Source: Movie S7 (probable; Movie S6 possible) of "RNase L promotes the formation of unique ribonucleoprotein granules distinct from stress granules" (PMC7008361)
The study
The authors transfect human cells with poly(I·C), a synthetic double-stranded RNA that mimics viral RNA, and study how the antiviral endoribonuclease RNase L and the kinase PKR affect cytoplasmic RNA-protein granules.

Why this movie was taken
To follow granule proteins live after poly(I·C). Most likely these are wild-type A549 cells (RNase L present) with red mRuby-2–PABPC1, a poly(A)-binding protein, and green GFP–G3BP1, a granule protein; yellow is overlap. Expression differs between cells. Less likely alternatives are U-2 OS cells with GFP–G3BP1 and red mRFP-DCP1 (a P-body marker), or cells pretreated with pateamine A. Single panel, probably spinning-disk confocal; 241 frames. The printed clock runs 00:00 to 120:00, read as min:s, about 30 s per frame. The delay between transfection and clock zero is not given. No scale bar.

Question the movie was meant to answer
Where are the two labelled proteins in each cell over time after poly(I·C), and how do any granules behave?

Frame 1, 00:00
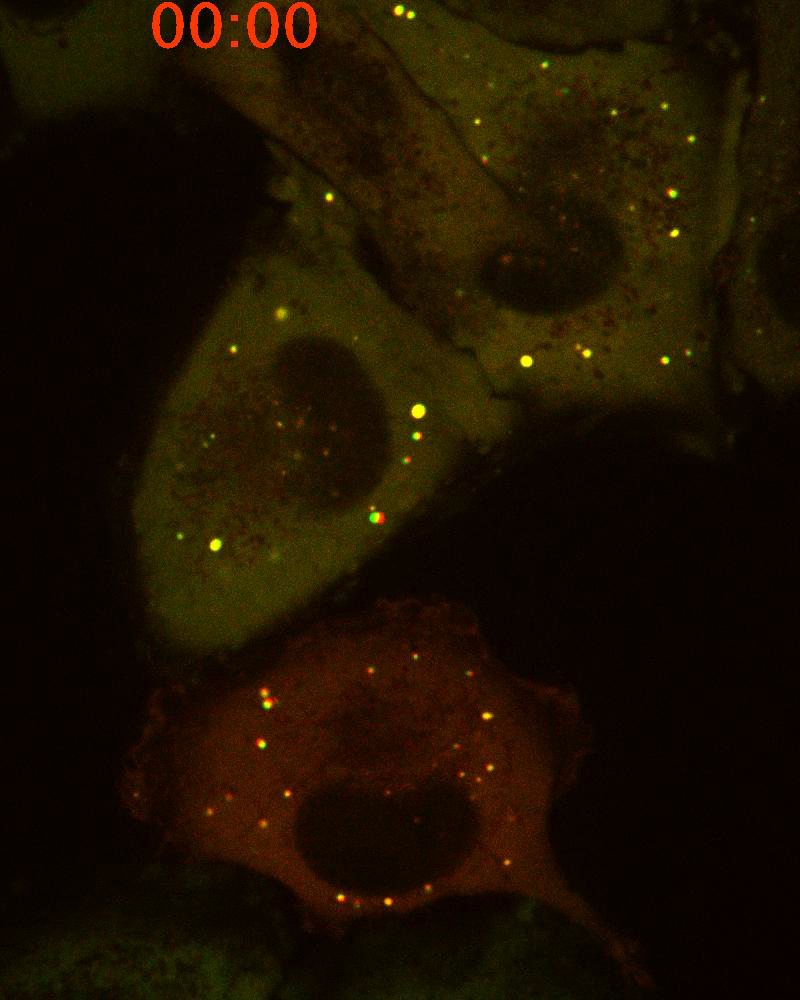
These human cells, probably A549, are sensing poly(I·C) as if it were viral RNA. Normally PABPC1 coats the poly(A) tails of cytoplasmic mRNAs, while G3BP1 stays mostly dispersed until untranslated mRNA accumulates and lets it nucleate condensates. Double-stranded RNA can push this system two ways. PKR phosphorylates eIF2α, stalling initiation and favouring stress granules, whereas OAS enzymes make 2-5A, which activates RNase L to degrade most mRNA. In other work, RNase L activation limits large stress granules, yields small, round G3BP1- and PABPC1-containing bodies, and later sends PABPC1 into the nucleus. The movie tests where these proteins go and how their granules behave.

At clock zero, the cells already hold scattered, compact, round cytoplasmic granules, most carrying both markers, over a substantial diffuse pool. Some granules show their two signals side by side, offset in differing directions, perhaps because they move between sequential exposures. The nuclei exclude most of both proteins, so there is no strong PABPC1 relocation yet, if the marker is PABPC1. The lower cell has a higher ratio of presumed PABPC1 to G3BP1 than its neighbours, probably from uneven expression, yet it also forms granules. Their small, round form would fit RNase L-dependent bodies, but one frame cannot establish their origin or exclude P-bodies.

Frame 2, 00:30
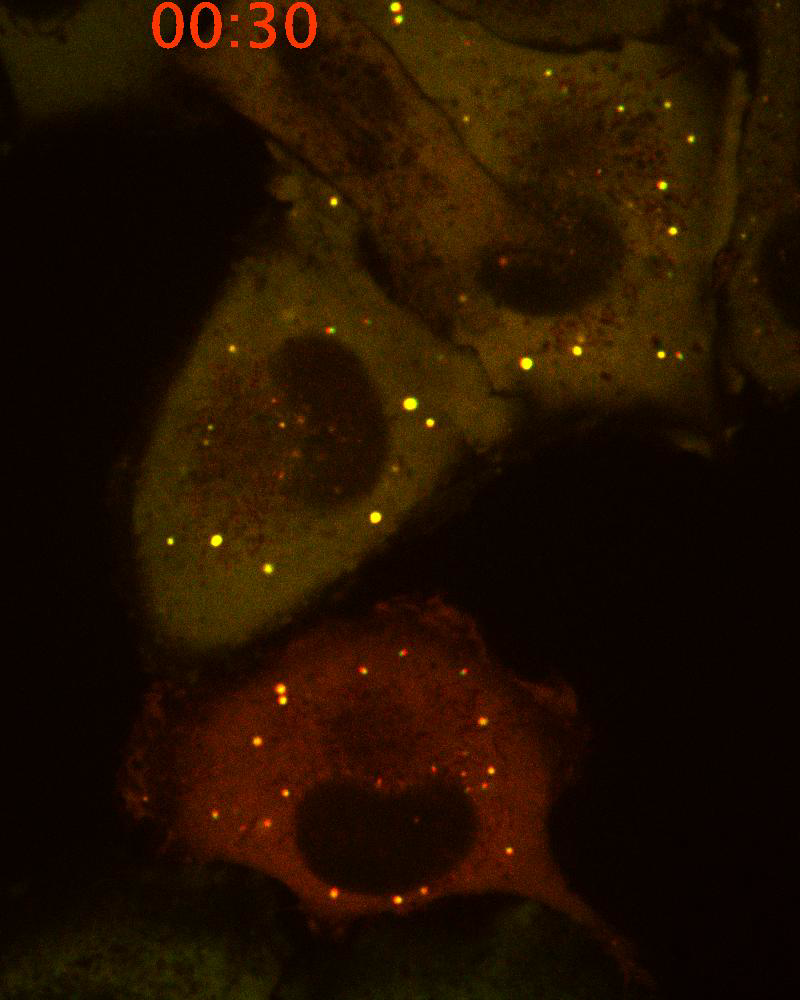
The granules drift through otherwise steady cytoplasm, and both markers remain in the same bodies. Beside the middle cell's nucleus, the large granule whose two signals sat side by side now shows them superimposed, while a small granule above the nucleus has become offset. This supports movement between sequential exposures over two docked compartments, such as a stress granule against a P-body, at least for that large granule.

Most granules shift by about a diameter or a few while the nuclei stay put, probably through diffusion and jostling by the cytoskeleton and organelles. Close pairs at the top and in the lower cell move or turn together without merging, so they may be tethered or simply share local flow. In the middle cell, one blurred body sharpens and another fades, more likely by crossing the focal plane than by assembling or dissolving. The presumed PABPC1 signal brightens across several cells at once, which suggests an imaging fluctuation; the nuclei still exclude it.

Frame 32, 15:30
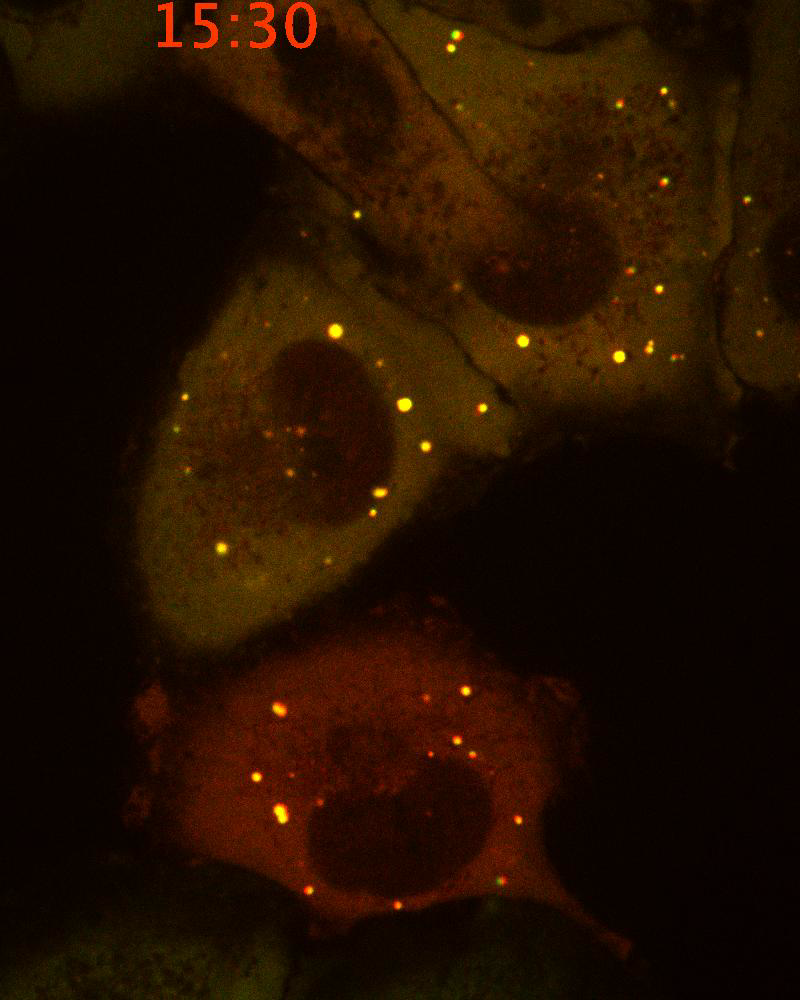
Granules in these cells are mobile and appear to be coarsening by contact, rather than nucleating in a new wave. In the lower cell, the upper pair that stayed separate earlier comes together and ends as one slightly elongated body. Nearer the nucleus, two granules that approached each other now touch. This fits liquid-like condensates that collide and slowly fuse, although contact need not lead to mixing: the pair in the upper-right cell touches and parts again. In the middle cell, a large body above the nucleus comes into focus at 01:30 beside a smaller granule. The two touch and part, and touch again at 05:30; afterwards one body is seen, blurred until 08:30 and then large and sharp. It drifted into the plane instead of assembling there, and may have absorbed its companion. Both markers stay together, and the granules remain compact, without large irregular stress granules.

Presumed PABPC1 is beginning to enter nuclei, most clearly in the lower cell, where the nucleus-to-cytoplasm ratio rises from about 0.26 at 04:00 to 0.41. The upper-right nucleus gains less and the middle one shows no clear change; G3BP1 shows no matching rise. Early import would be expected if RNase L is removing the mRNA that retains PABPC1 in the cytoplasm, but the change is still small.

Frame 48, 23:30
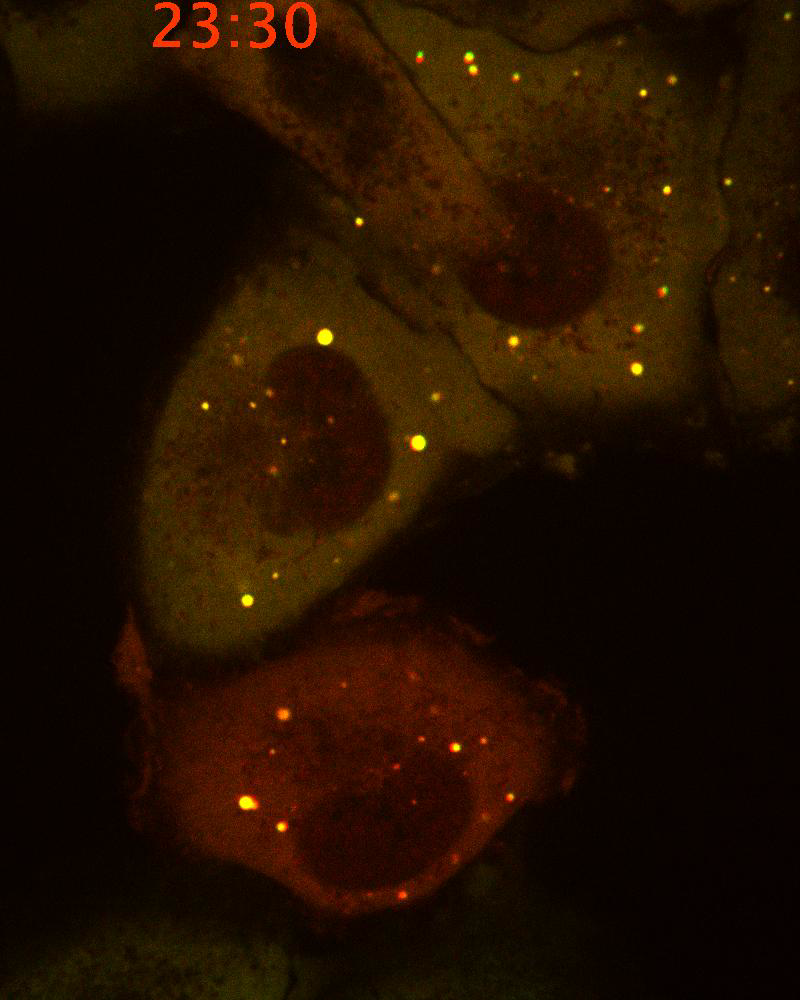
Coalescence is now clear: granules in the middle and lower cells merge and relax into rounder bodies, as liquid-like condensates pulled in by surface tension would. Beside the middle cell's nucleus, a smaller granule approaches the large one by 17:00, touches it by 18:00, and the joint body is nearly round by 21:00. In the lower cell, both elongated bodies round up within about 1.5 to 4 minutes, weakening the docking-only explanation. The larger one briefly leaves focus, returns, and ends with another granule against its side. The close pair at the top of the upper-right cell still stays separate, so contact alone is not always enough. No new wave of granules is evident.

Presumed PABPC1 keeps rising in the nuclei relative to cytoplasm, without matching G3BP1, which supports gradual import. The lower cell shows the largest proportional shift: it began with the darkest nucleus, and its nucleus-to-cytoplasm ratio, about 0.5, has roughly doubled since 04:00. The lower cell also retracts its thinning tail between 22:00 and 23:30, probably through actomyosin contraction and lost adhesion, without an evident link to its granules.

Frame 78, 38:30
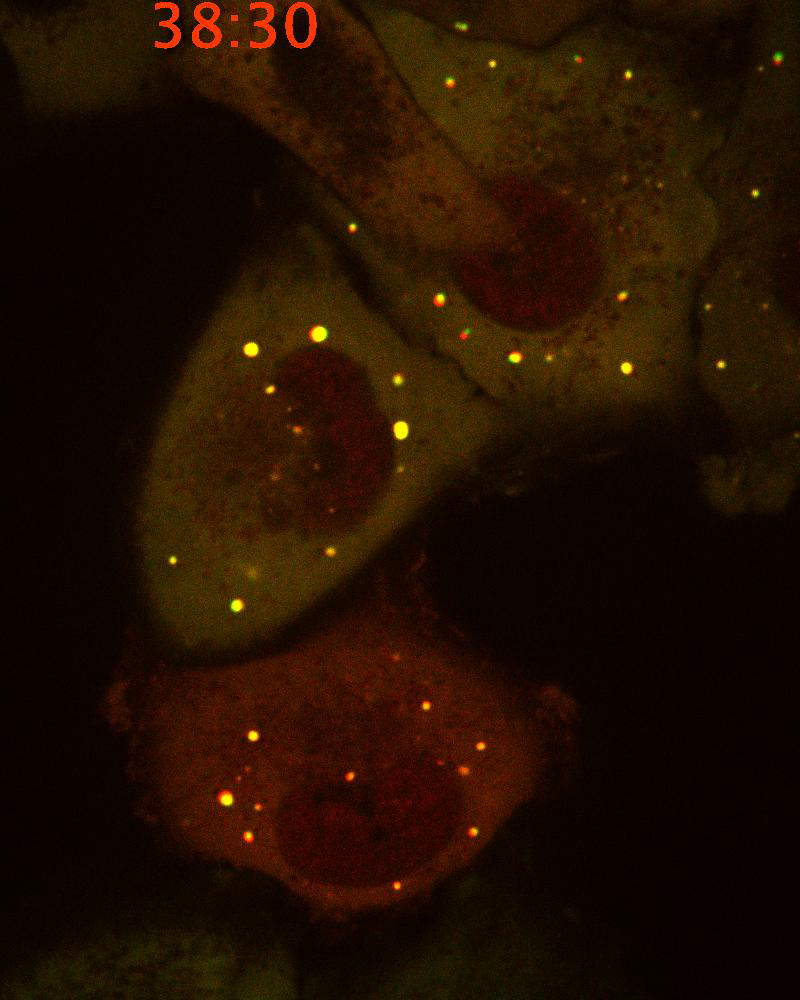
The cells are probably moving further into an RNase L-type state, as presumed PABPC1 keeps building up in nuclei while G3BP1 stays cytoplasmic. All three main nuclei are stronger again, with dark nucleolus-like patches spared. The lower cell is now ahead: its nucleus has reached about two-thirds of its cytoplasmic level, partly because its cytoplasm dims. The slow rise fits loss of the mRNA that holds PABPC1 in the cytoplasm, though mRNA is not measured here. When a viral nuclease removes cytoplasmic poly(A) RNA, freed PABPC1 likewise enters the nucleus, through importin α [PMC3192849]. The elongated cell at the top keeps a dark nucleus and has no obvious granules, so it may have received little poly(I·C) or not yet responded.

Coarsening continues. The lower cell's docked granule is absorbed into a single round body by about 25:00. Beside the middle cell's nucleus, the large granule touches a small neighbour at 28:00 and takes it in by 29:00, then meets another at 35:30 to 36:00 and is elongated from 37:00 to 38:30, probably in mid-fusion. The new large granule at that nucleus's other side began as a blurred body, so it mainly drifted into focus.

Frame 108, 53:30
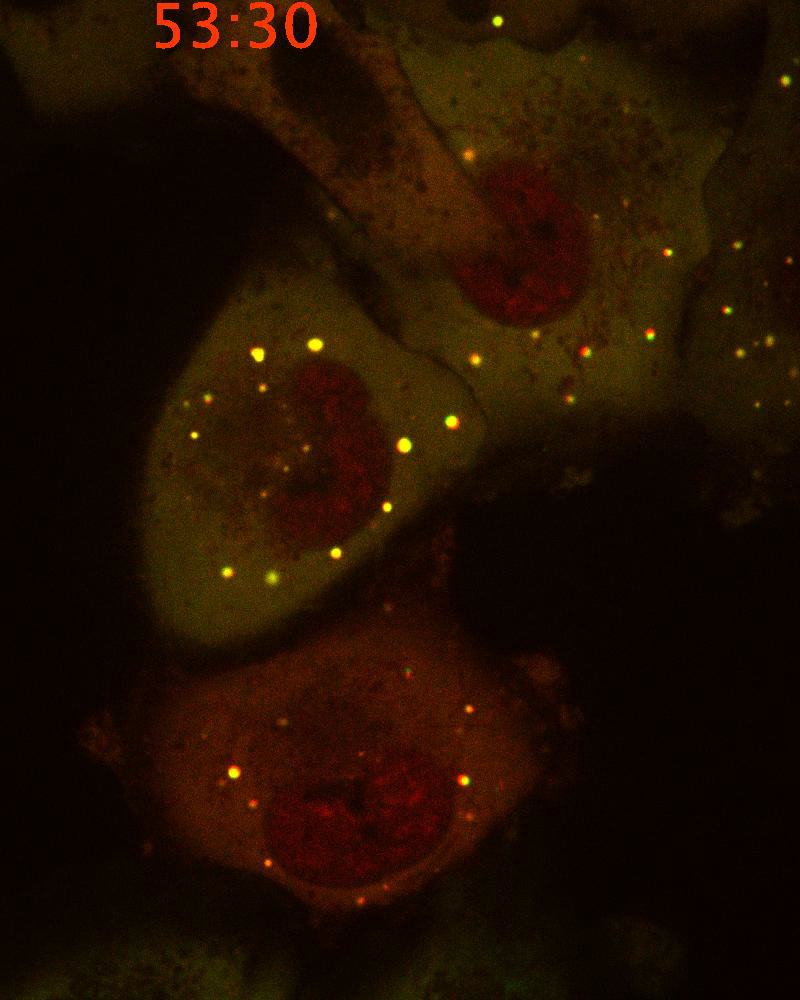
PABPC1, if that is the marker, keeps moving into the nuclei of the granule-bearing cells. The middle, upper-right and lower nuclei are clearly brighter, while G3BP1 stays cytoplasmic. The signal is also becoming uneven, most obviously as bright patches in the lower nucleus; PABPC1 may be collecting in particular nuclear domains, perhaps with retained RNA. The elongated cell at the top still has a dark nucleus and no obvious granules. This argues that import and granule formation follow a response within each cell rather than an imaging drift.

The elongated granule beside the middle nucleus rounds up by about 43:30, supporting the earlier reading of mid-fusion. Both it and the large granule at the nucleus's upper edge then blur or fade and return sharp by 53:30, so they left the focal plane rather than dissolving. In the lower cell, crowded granules beside the nucleus probably merge between 43:30 and 46:00. G3BP1 bodies thus persist, still compact, while PABPC1 is redistributed.

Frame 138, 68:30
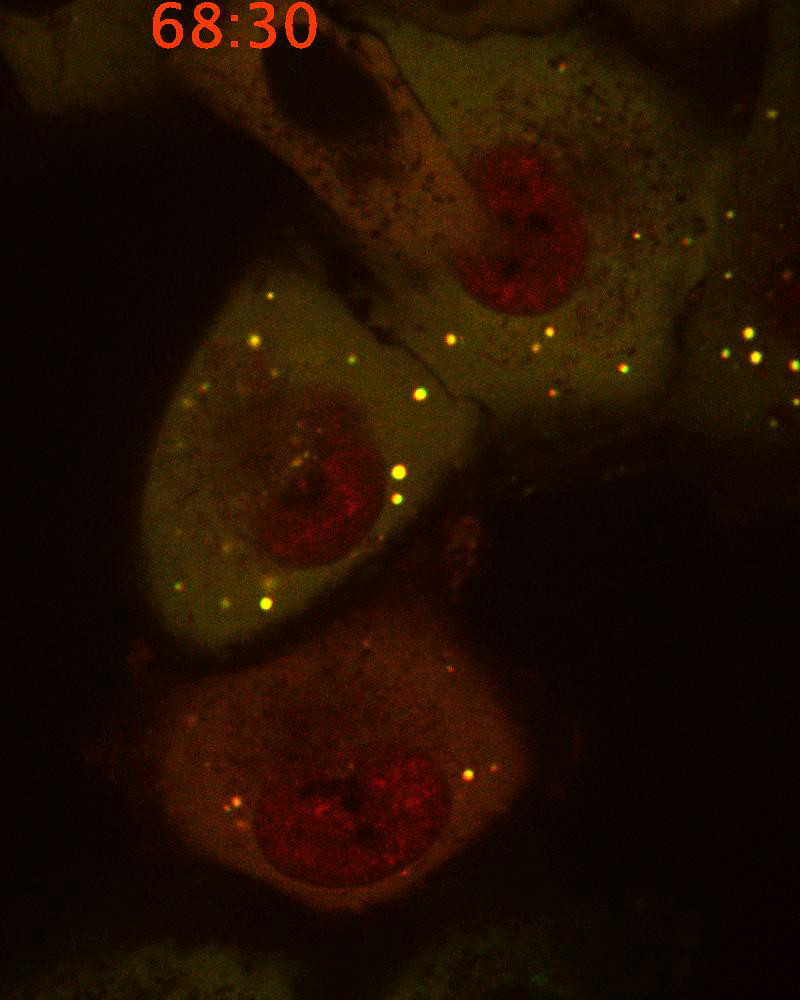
Granule fusion continues in the middle cell while presumed PABPC1 fills the nuclei. Up and to the side of its nucleus, a docked pair is dumbbell-shaped at 54:00 and a single rounded body by about 56:00. Near the cell's lower edge, two granules touch at 66:00, form one body at 66:30 and are round by 67:00; the signal area of the joint body roughly matches the two together, so this is a merger and not overlap in depth. The fused body then leaves focus as a third granule slides next to it, giving the sharp-and-blurred pair at 68:30. The large granule beside the nucleus stays round and distinct from a smaller one that moves close. The bodies above the nucleus blur by 61:00, more like leaving focus than dissolving. In the lower cell, fewer granules are in focus, but loss cannot be distinguished from depth movement.

The nuclear pool is also becoming more organised. The lower nucleus, now above its cytoplasm in presumed PABPC1, contains many bright specks, and the upper-right one is more intense around sharply spared, nucleolus-like areas. This probably reflects binding to nuclear RNA or RNA-rich domains after cytoplasmic mRNA loss. G3BP1 remains cytoplasmic, and the elongated top cell's nucleus stays dark.

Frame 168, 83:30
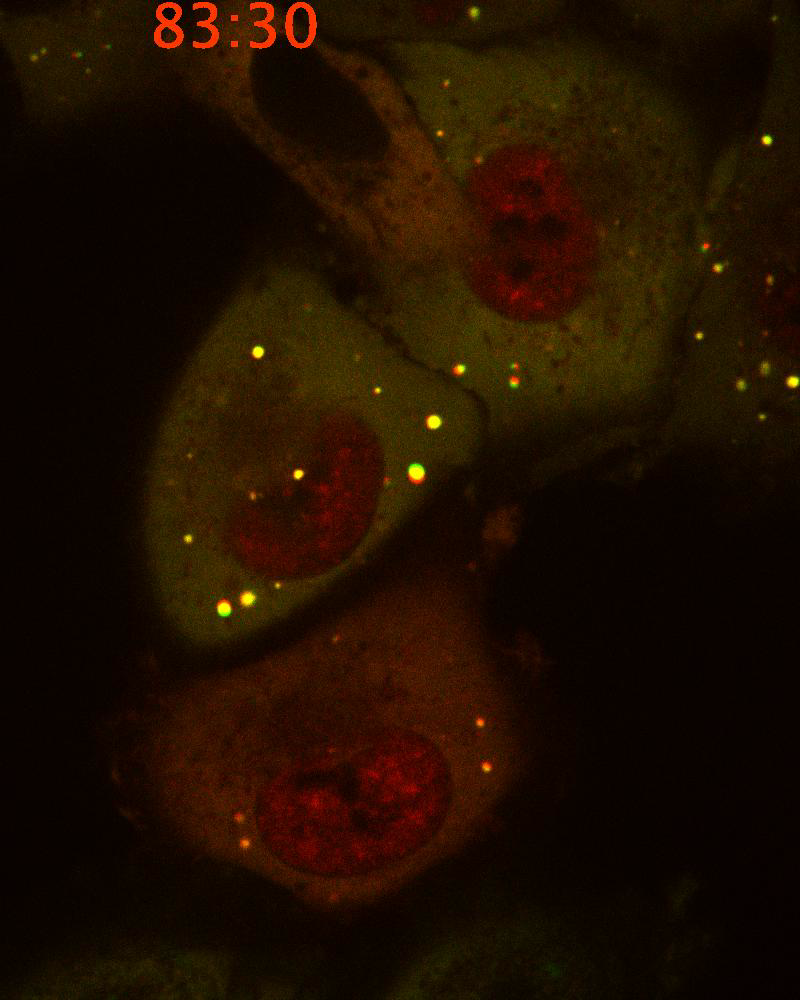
A new cell is now joining the response: the neighbour at the upper left, free of granules until about 72:00, assembles several. The first speck is clear by 73:00, small bodies appear across its cytoplasm from 76:30, and the largest grow and touch by 83:30. Their appearance as many tiny bodies that then enlarge fits assembly better than movement into focus, and shows that cells start at different times.

In the middle cell, fusion continues, so its condensates remain liquid-like more than an hour into the movie. Along the lower edge, a granule takes in a neighbour at 72:30 and is round by 73:30. To the upper right of the nucleus, two bodies touching at 73:30 give way to one large round granule by 76:00, a probable merger. Beside the nucleus, two granules approach at 77:00, form an oval at 78:00 and are nearly round by 78:30, with their combined area conserved. Near the cell's top, a body elongated at 81:00 is round by 83:30. Along the lower edge, two granules overlap at 79:00 but separate again, perhaps at different depths.

Presumed PABPC1 strengthens further in all three main nuclei, and the lower nucleus's bright patches become more pronounced, while G3BP1 stays cytoplasmic. The elongated top cell still has a dark nucleus and no obvious granules.

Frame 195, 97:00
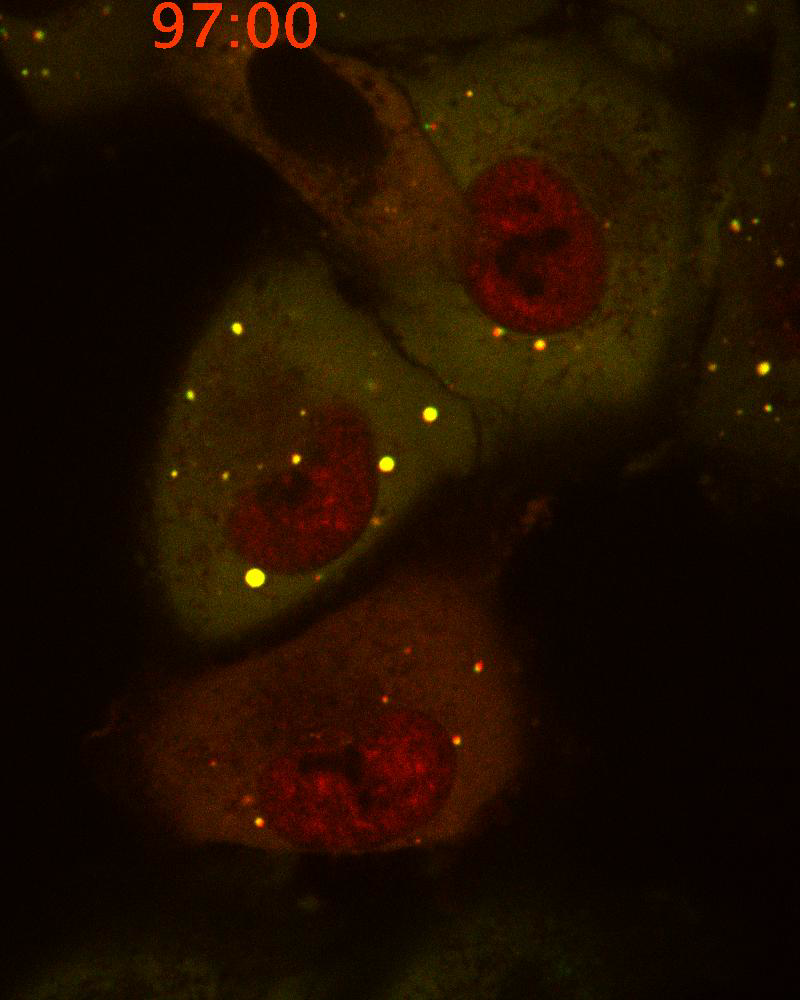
Condensates in the middle cell are still coarsening by fusion. The two large granules along its lower edge, separate and sharp at 88:00, touch at 88:30 to 89:30, form one oval body at 90:00 and are nearly round by 91:00. The product is the largest granule in the cell, and its size matches the pooled volume of the two, so a pair that had come close before without merging has now fused. The large granule beside the nucleus drifts up to the nuclear edge, and the body in the nuclear notch dims by 92:30 and returns by 97:00, probably through depth movement.

The elongated top cell, long without granules, now seems to be starting its own response. Small bodies carrying both markers appear over its cytoplasm from about 93:00, and several are present by 97:00. They probably belong to it, although it partly overlaps the upper-right cell. Its nucleus is still dark, so granule assembly comes before any visible nuclear PABPC1 there.

Presumed PABPC1 rises further in the three main nuclei, most in the lower cell, while G3BP1 remains cytoplasmic. The lower cell retracts its bottom margin, mostly around 88:00 to 90:00, and its nucleus shifts inward. Lost adhesion under actomyosin tension is likely, whether from stress or ordinary motility.

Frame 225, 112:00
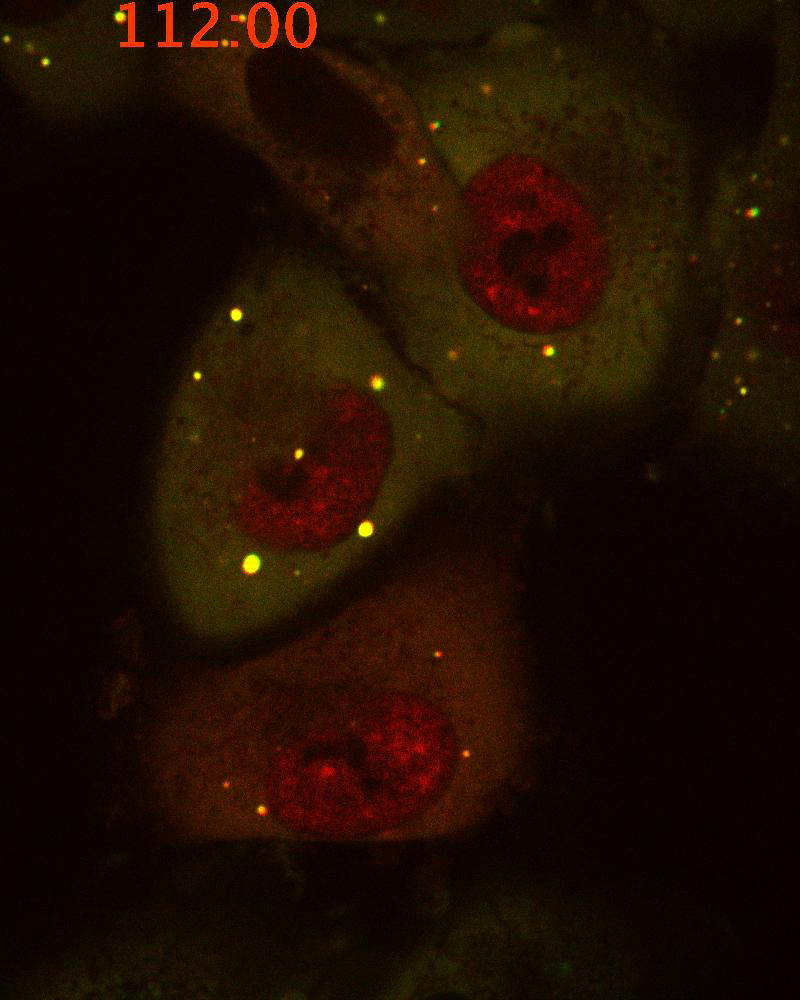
The elongated top cell is now repeating the sequence already completed by its neighbours. Its granules persist and enlarge, and several sit inside its border against the nucleus, so they are its own and not those of the overlapping cell. Presumed PABPC1 in its nucleus starts to climb at about 102:00 to 104:30 and is up by roughly a third by 112:00, while nuclear G3BP1 does not rise. Import therefore becomes visible about ten minutes after granule assembly. That order fits loss of cytoplasmic mRNA, with granules forming promptly and freed PABPC1 accumulating more slowly.

The middle cell's condensates keep moving as compact bodies rich in both markers. The largest, along the lower edge, nearly vanishes at 99:30 and 104:30 but is large and sharp again by 107:00, so it left the focal plane. A small companion beside it at 107:00 is gone by 108:00 and may have been absorbed. The large granule at the nucleus slides down the margin. The one to its upper right moves to the nuclear tip, where a smaller body touches it at 108:30 and only one remains at 109:00, a possible fusion partly hidden by defocus.

Presumed PABPC1 forms more distinct patches in the upper-right nucleus, still filling, while the lower nucleus has levelled off. G3BP1 stays cytoplasmic.

